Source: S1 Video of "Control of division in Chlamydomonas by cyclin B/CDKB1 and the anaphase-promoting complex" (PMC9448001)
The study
The authors use long-term single-cell time-lapse imaging of wild-type and temperature-sensitive mutant cells to study cyclin B (CYCB1), its kinase partner, the anaphase-promoting complex and microtubules. Chlamydomonas grows, then may divide several times inside the mother cell wall (multiple fission).

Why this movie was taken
It follows CYCB1 in one cell whose cycb1-5 mutation is rescued by a CYCB1-GFP transgene, at about 33 °C. Bottom left: brightfield; black line, hand-drawn cell outline. Bottom right: fluorescence; blue, chloroplast autofluorescence; yellow, CYCB1-GFP after computed removal of chloroplast signal. White line: computed hull holding 50% of the GFP signal. Top, left to right: total chloroplast (blue) and GFP (yellow) signal; total GFP (yellow) and its concentration in the hull (black); histogram of intensities in the hull; surface plot of GFP intensity. Single focal plane, one frame every 3 min; printed clock 05:00 to 09:09 (h:min). Axis numbers on the images are pixels; scale not stated.

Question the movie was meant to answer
How do the amount and location of CYCB1-GFP change over time in a single living cell, and how do any changes relate to visible cell division?

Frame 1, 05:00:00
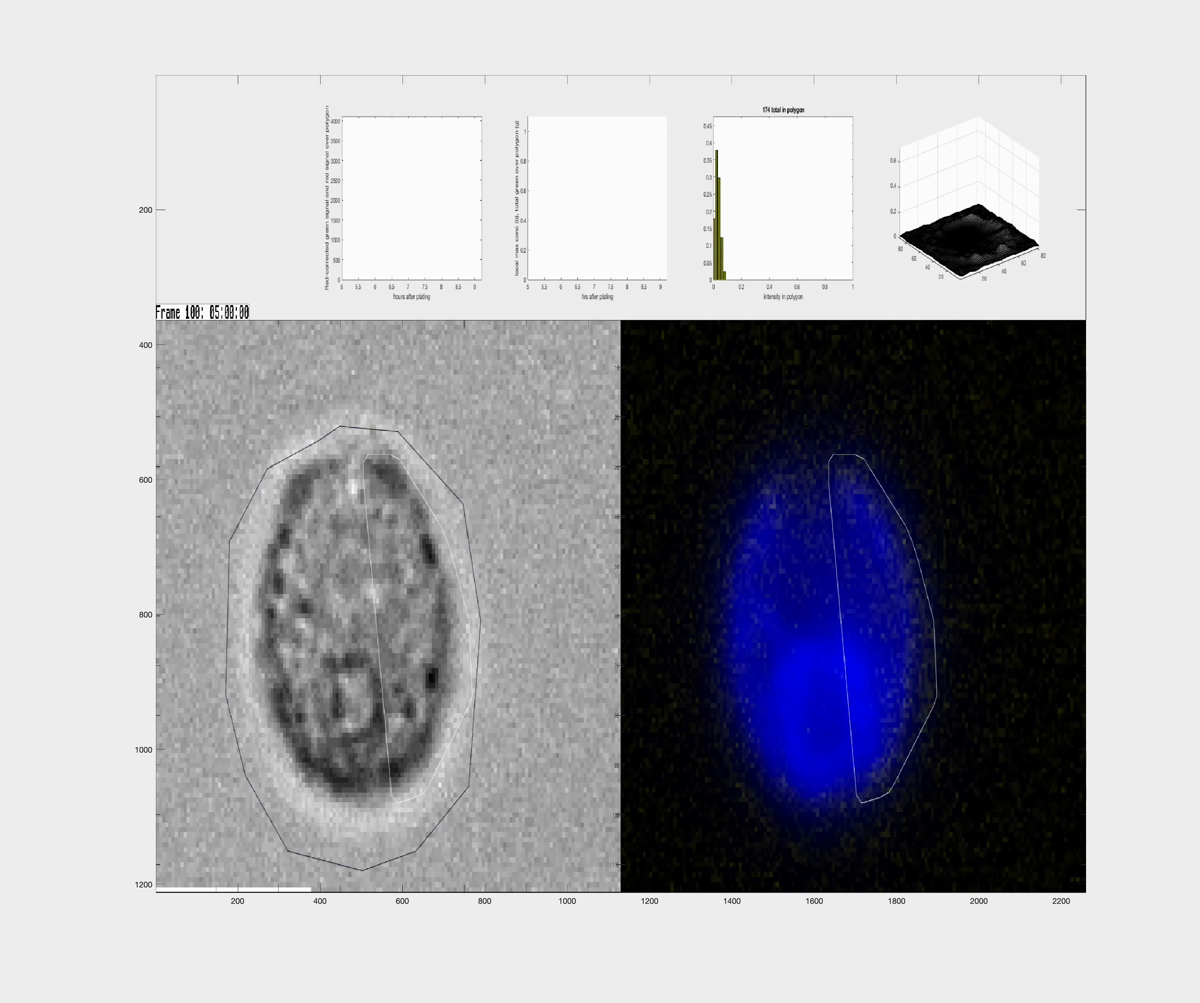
This is a single large *Chlamydomonas* cell in G1, or at least before mitosis. It has grown but not yet divided: brightfield shows one undivided oval body with no furrow. Its one cup-shaped chloroplast fills the basal half, where autofluorescence is strongest, and sends thinner walls toward the anterior. The round, ringed body in the base is the pyrenoid, the chloroplast's carbon-fixing compartment. The nucleus normally sits in the cup's opening, probably the paler central region here, with the basal bodies at the anterior pole.

In multiple fission, a cell that has grown severalfold runs rapid rounds of DNA replication, mitosis and cleavage inside the mother wall. Cyclin B, bound to its CDK partner, drives entry into mitosis, and in other eukaryotes the anaphase-promoting complex then marks it for destruction, allowing exit. At about 33 °C the mutant cycb1-5 protein is presumably compromised, so division here should depend on the CYCB1-GFP transgene, making the reporter the working cyclin.

CYCB1-GFP is now essentially undetectable: intensities cluster near zero and the surface plot is flat. The hull runs along one flank, fitted to background, so it does not mark a real location. The cyclin is therefore absent or below detection, as expected before commitment to mitosis.

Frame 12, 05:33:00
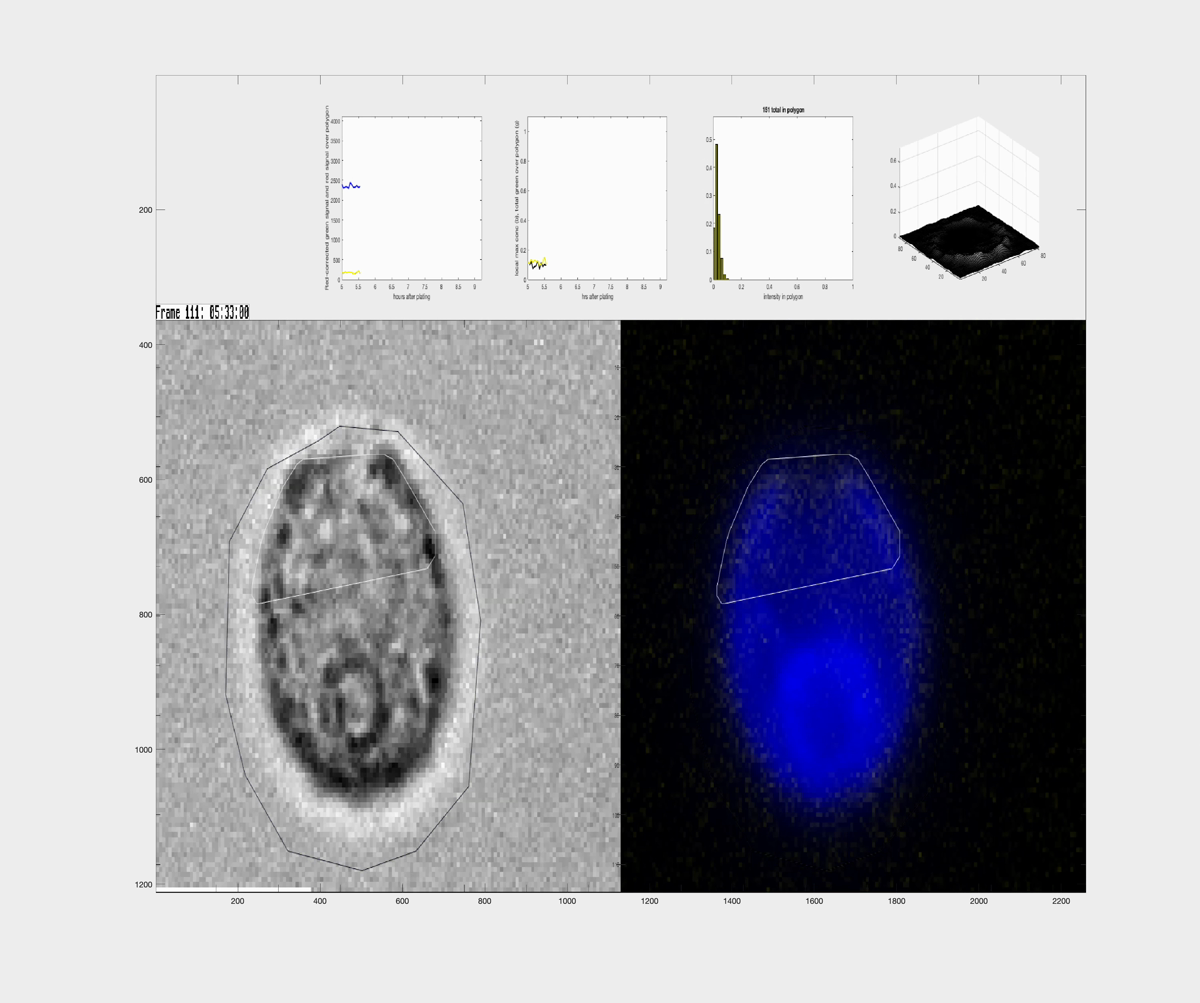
The cell stays in its pre-mitotic state for these 33 minutes, with no sign that it has begun to accumulate CYCB1. Total CYCB1-GFP wavers along a flat baseline, with its last slight rise no larger than the earlier fluctuations, and the surface plot has no peak. The hull jumps from flank to flank and across the anterior half between time points, far more than a stable nuclear pool would; its frequent inclusion of the anterior probably reflects weak background left where the chloroplast is thin.

The cell also keeps its interphase organisation: one undivided body, an intact pyrenoid in the basal chloroplast, and steady total autofluorescence. Growth over half an hour would be too small to see clearly here. A constitutively stable cyclin would be expected to build up as the cell grows, so the low baseline suggests that CYCB1 is not yet being made, or is destroyed as fast as it is made; the movie cannot separate these.

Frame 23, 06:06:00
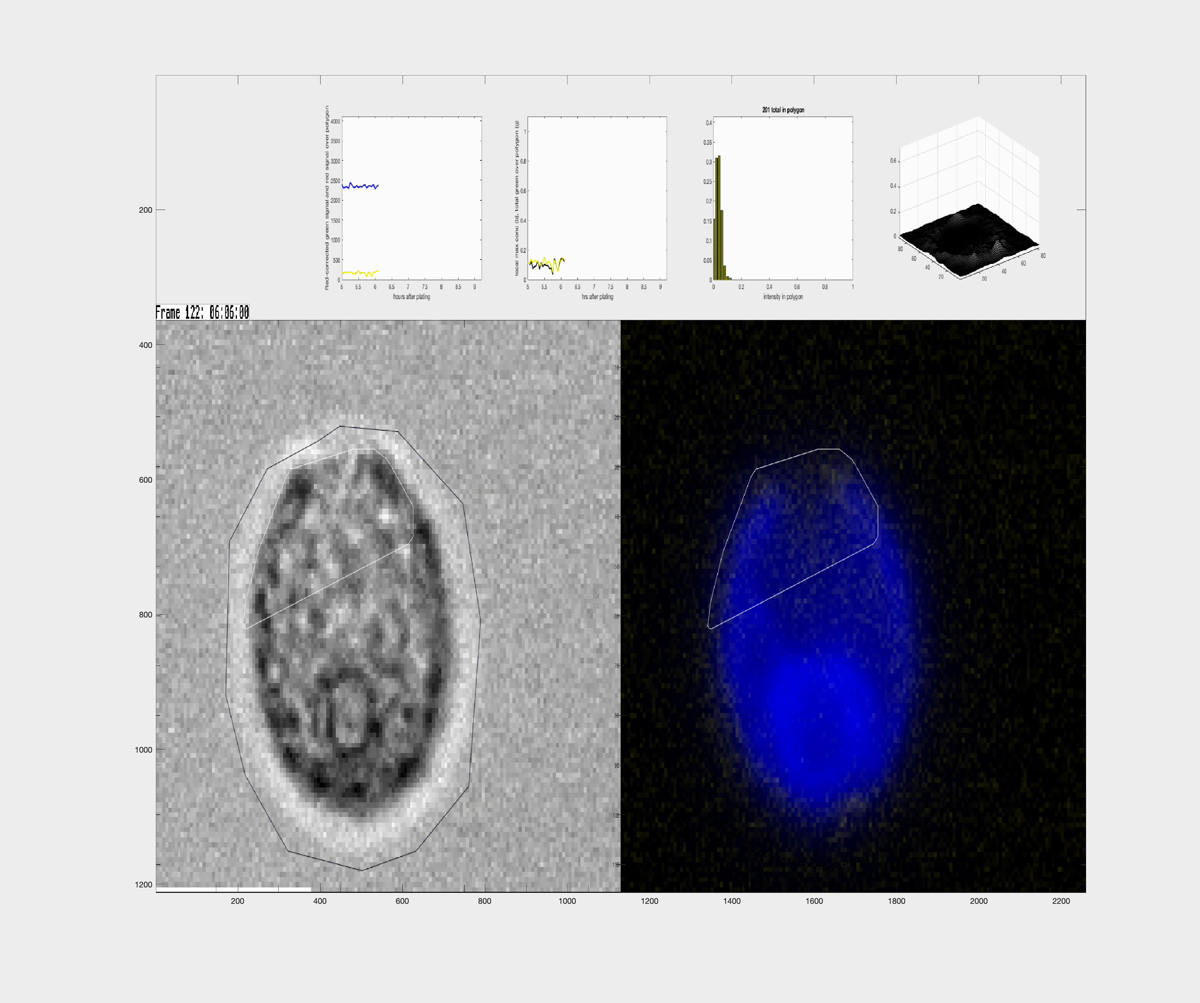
The cell is still in its pre-mitotic state, and CYCB1 has not clearly begun to accumulate. Total CYCB1-GFP dips at 05:45 and 05:54, but the empty field around the cell dims at the same two time points, so these are not episodes of cyclin destruction. The total ends about a fifth above its starting baseline, a level already touched once near 05:30. Intensities inside the hull stay near zero and no peak stands out, so this small excess is not yet good evidence of new synthesis. The hull has favoured the anterior half lately, where the nucleus and basal bodies would be expected, but its outline keeps shifting. A faint early pool there is possible, though background in the thin-chloroplast region explains it equally well.

The cell remains one undivided body, with its pyrenoid intact and chloroplast autofluorescence steady. A pale line at the anterior pole comes and goes. It is probably the gap between chloroplast lobes seen at slightly different focus; an early cleavage furrow should instead persist and deepen. With neither a clear cyclin rise nor a furrow, the cell is probably still in G1, although this movie cannot show whether DNA replication has begun.

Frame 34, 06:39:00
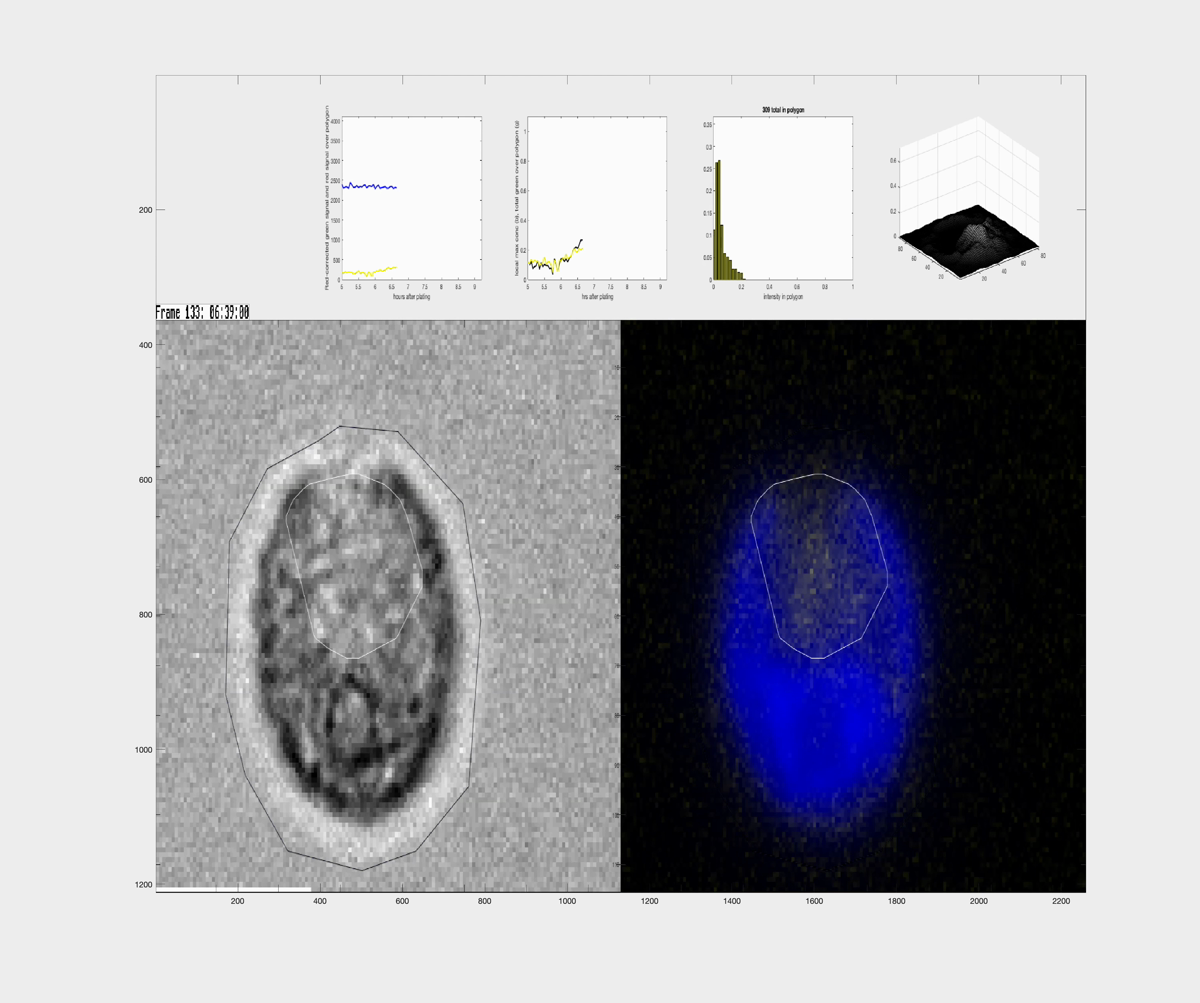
The cell has begun to accumulate CYCB1, while still visibly undivided. Total CYCB1-GFP climbs to nearly twice its earlier baseline, and its concentration in the hull rises more steeply, so the new protein is gathering in one region. The hull has stopped jumping and settles between the anterior pole and the pyrenoid, where a low mound and a tail of brighter pixels now appear. That region probably includes the nucleus, but the signal is too diffuse to show a nuclear boundary. Thin-chloroplast background cannot readily explain a sustained rise while chloroplast autofluorescence stays level. In hindsight, the recovery seen by 06:06 was probably its beginning.

Synthesis now outpaces destruction. In synchronized *Chlamydomonas* cultures, CYCB1 transcripts rise around S/M, so new transcription is likely, perhaps with low anaphase-promoting complex activity. The pyrenoid remains intact and no furrow persists, so the cyclin rise precedes visible division; mitosis itself cannot be judged here.

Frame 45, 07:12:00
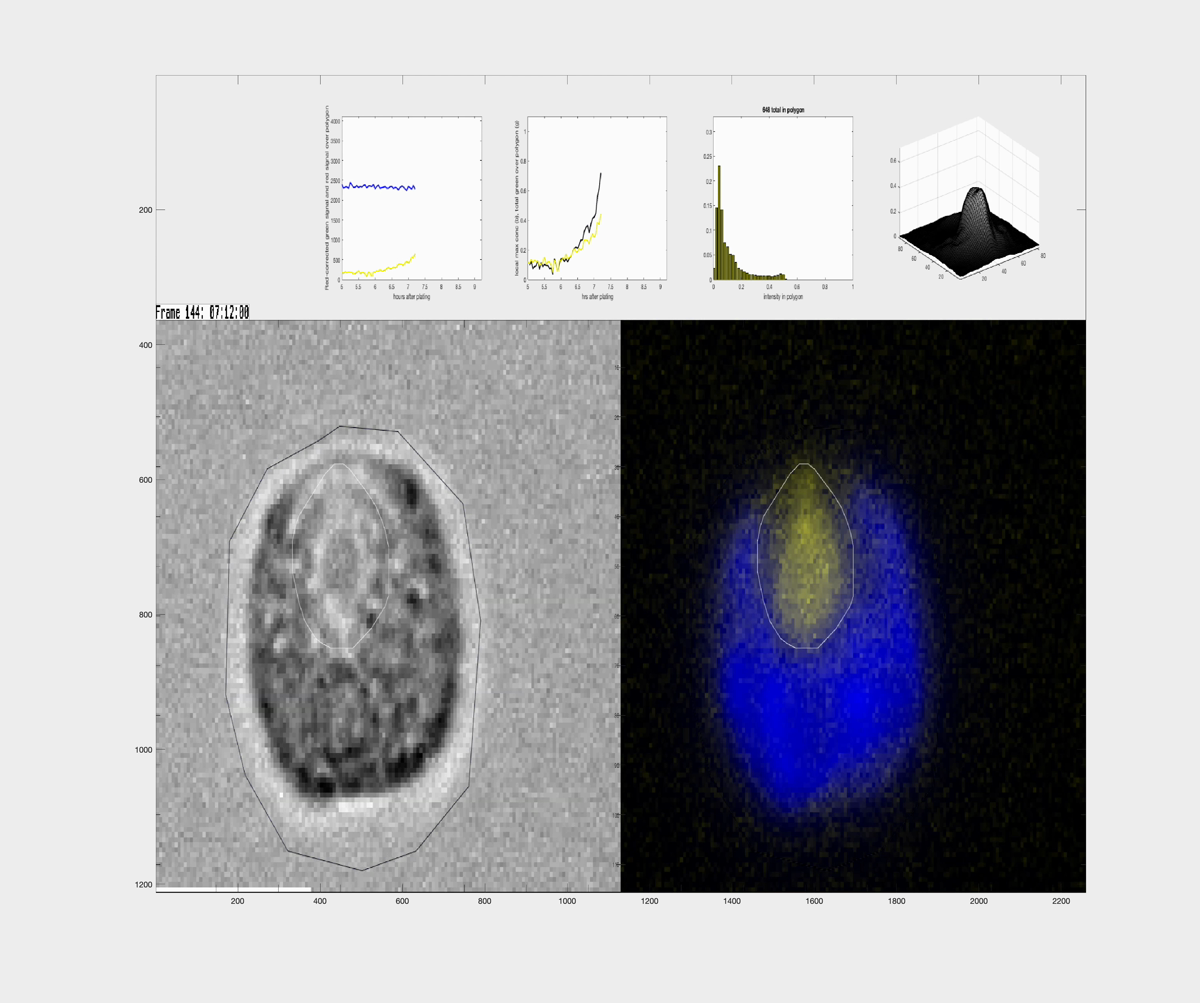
The cell is accumulating CYCB1 quickly and concentrating it, probably in and around the nucleus, as it nears mitosis. Total CYCB1-GFP roughly doubles while its concentration in the hull rises about two and a half fold, fastest in the last few minutes, so local gathering adds to net accumulation. The diffuse mound becomes a steep peak, and the hull tightens around a teardrop pool reaching toward the anterior pole. Its brightest part overlies a rounded body with a pale rim that has become clear in brightfield, plausibly the nucleus. Nuclear import would explain this, although a redistribution of cell contents could also help. The anterior extension may reflect cyclin near the basal bodies, but no spindle can be resolved.

From 07:09 the basal end of the protoplast flattens with a shallow dent, and the chloroplast's basal edge becomes slightly two-lobed. This could be an early constriction, or the protoplast reshaping inside the wall; no cleft runs inward from it, so it is not yet a cleavage furrow. The pyrenoid's outline blurs but can still be traced. Pyrenoids partly or wholly dissolve during Chlamydomonas division (PMC13086578), though a small turn or focus change would blur it too. Autofluorescence stays steady, and CYCB1 has not begun to fall, so any destruction by the anaphase-promoting complex is still being outpaced.

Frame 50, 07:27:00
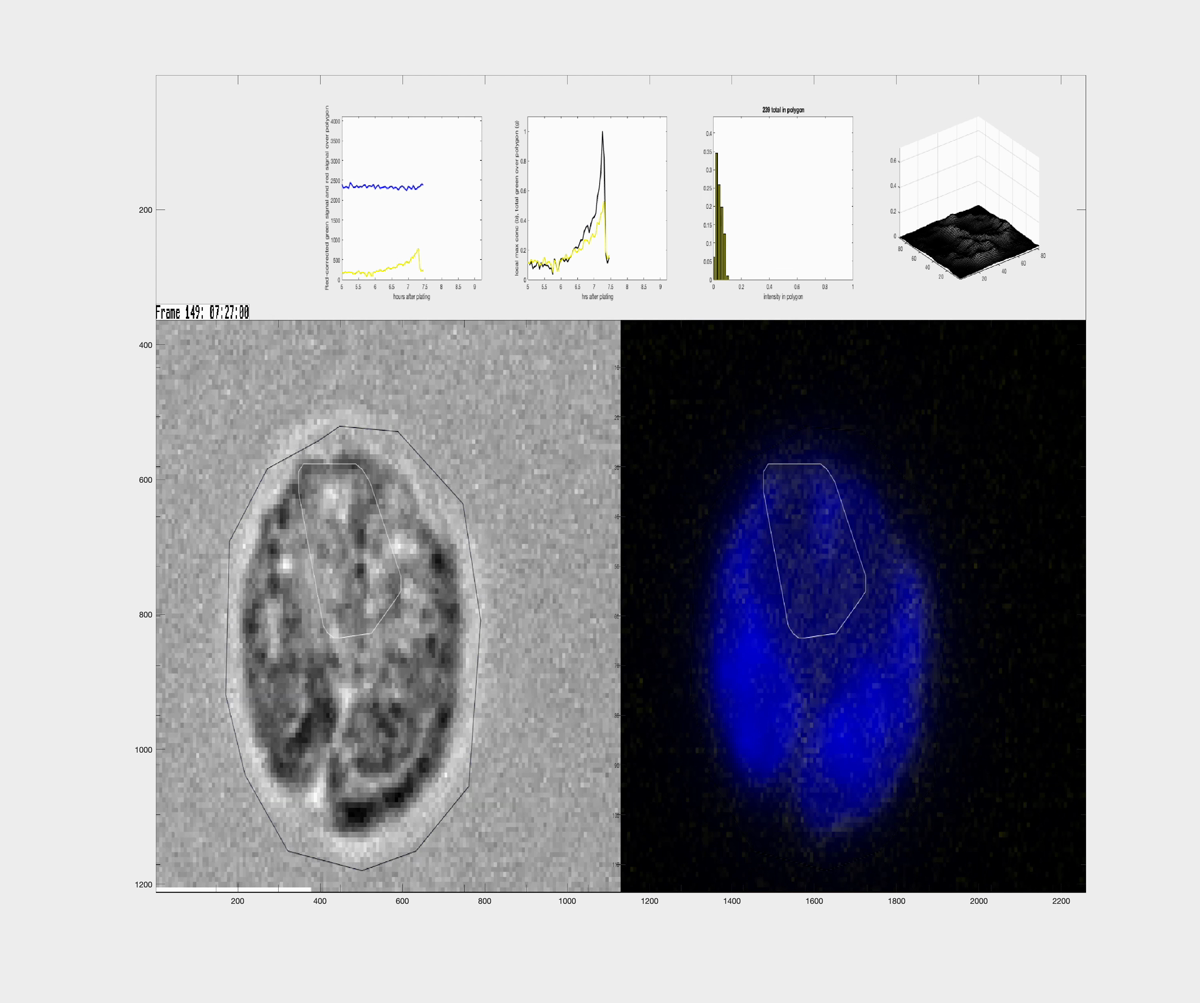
The cell probably passes through metaphase, destroys most of its CYCB1 and cleaves in two. CYCB1-GFP concentration peaks at 07:15, when the pool is most compact. By 07:18 the pool is about a third larger and rounder, with a haze in the anterior cytoplasm, while the total reaches its maximum, so this is redistribution before loss. In other cells of the same study carrying a microtubule marker, CYCB1 spreads in the same way as the bipolar spindle assembles, then fades within minutes. Other nuclear proteins also escape for about 3 minutes at each Chlamydomonas mitosis, probably through the envelope's open poles (PMC8081180). Spindle and leakage therefore both fit here, though neither is labelled. By 07:21 CYCB1 is close to baseline. Steady autofluorescence argues against focus loss or bleaching; proteolysis through the anaphase-promoting complex, probably at anaphase, fits best.

A midline cleft with a basal notch is present by 07:21 and cuts deeper by 07:24. Sampling cannot order the furrow against the CYCB1 loss, though both follow the peak. The halves then slide past each other, and the chloroplast is split between them, each with a probable pyrenoid. Phycoplast microtubules normally guide this cleavage, but are unlabelled here. The hull again fits background.

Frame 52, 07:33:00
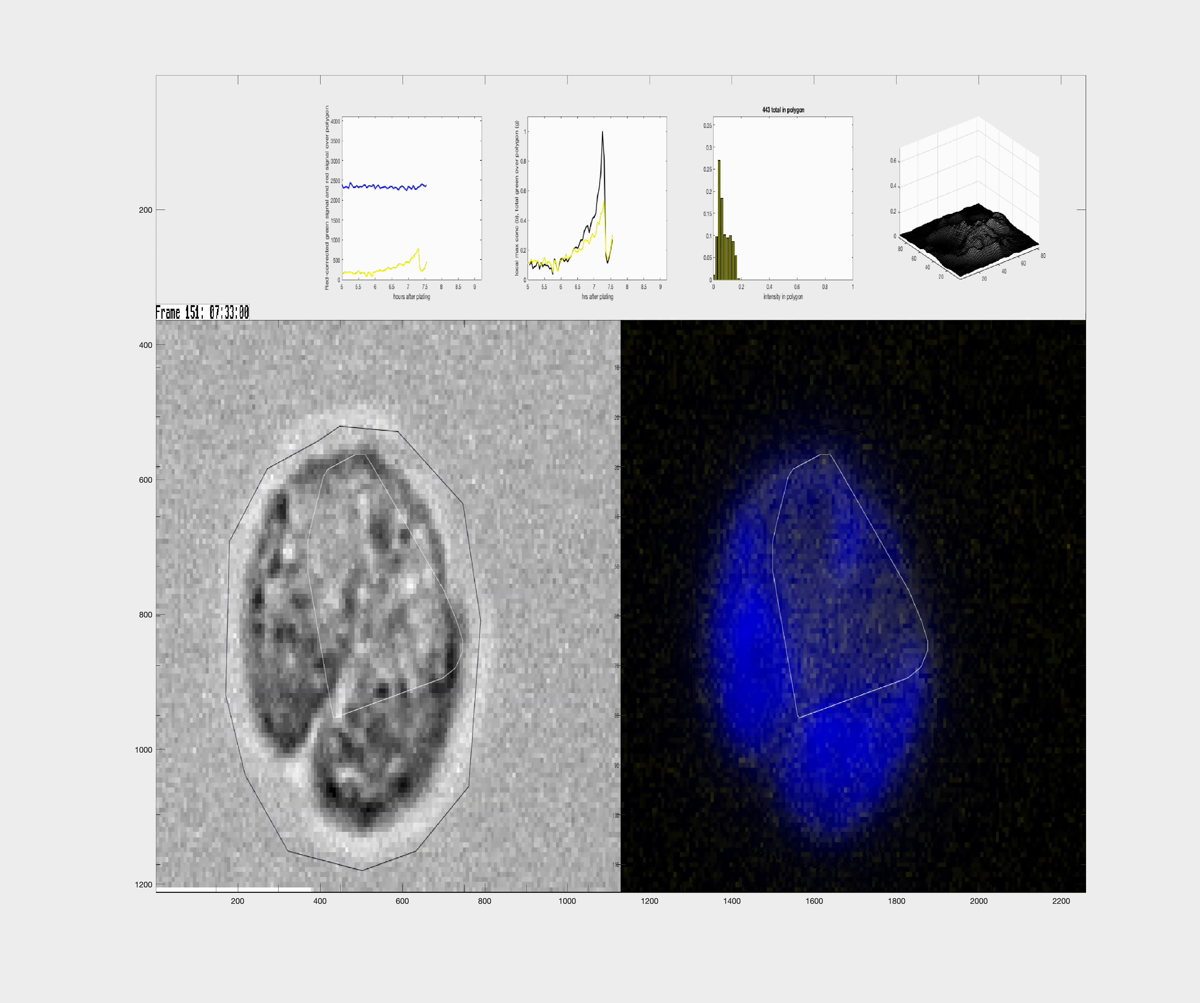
The two daughters are probably already starting a second division round, because CYCB1 is accumulating again within minutes of its destruction. Total CYCB1-GFP nearly doubles from its 07:27 low, rising at both time points, while chloroplast autofluorescence stays level. The first comparable rise took roughly half an hour or more, so this return is much faster. Synthesis probably never stopped, and the anaphase-promoting complex has probably been switched off again, letting the cyclin build up without a growth phase, as multiple fission requires. Two time points are few, and shifting chloroplasts could add some background.

The new CYCB1 is diffuse: intensities shift upward and a low, broad mound forms, but concentration in the hull rises only about in step with the total. The hull is wide and lies over chloroplast-poor cytoplasm, probably of both daughters, so it does not resolve two nuclei.

The basal cleft persists and tilts as the daughters continue to shift against each other, which supports real cleavage.

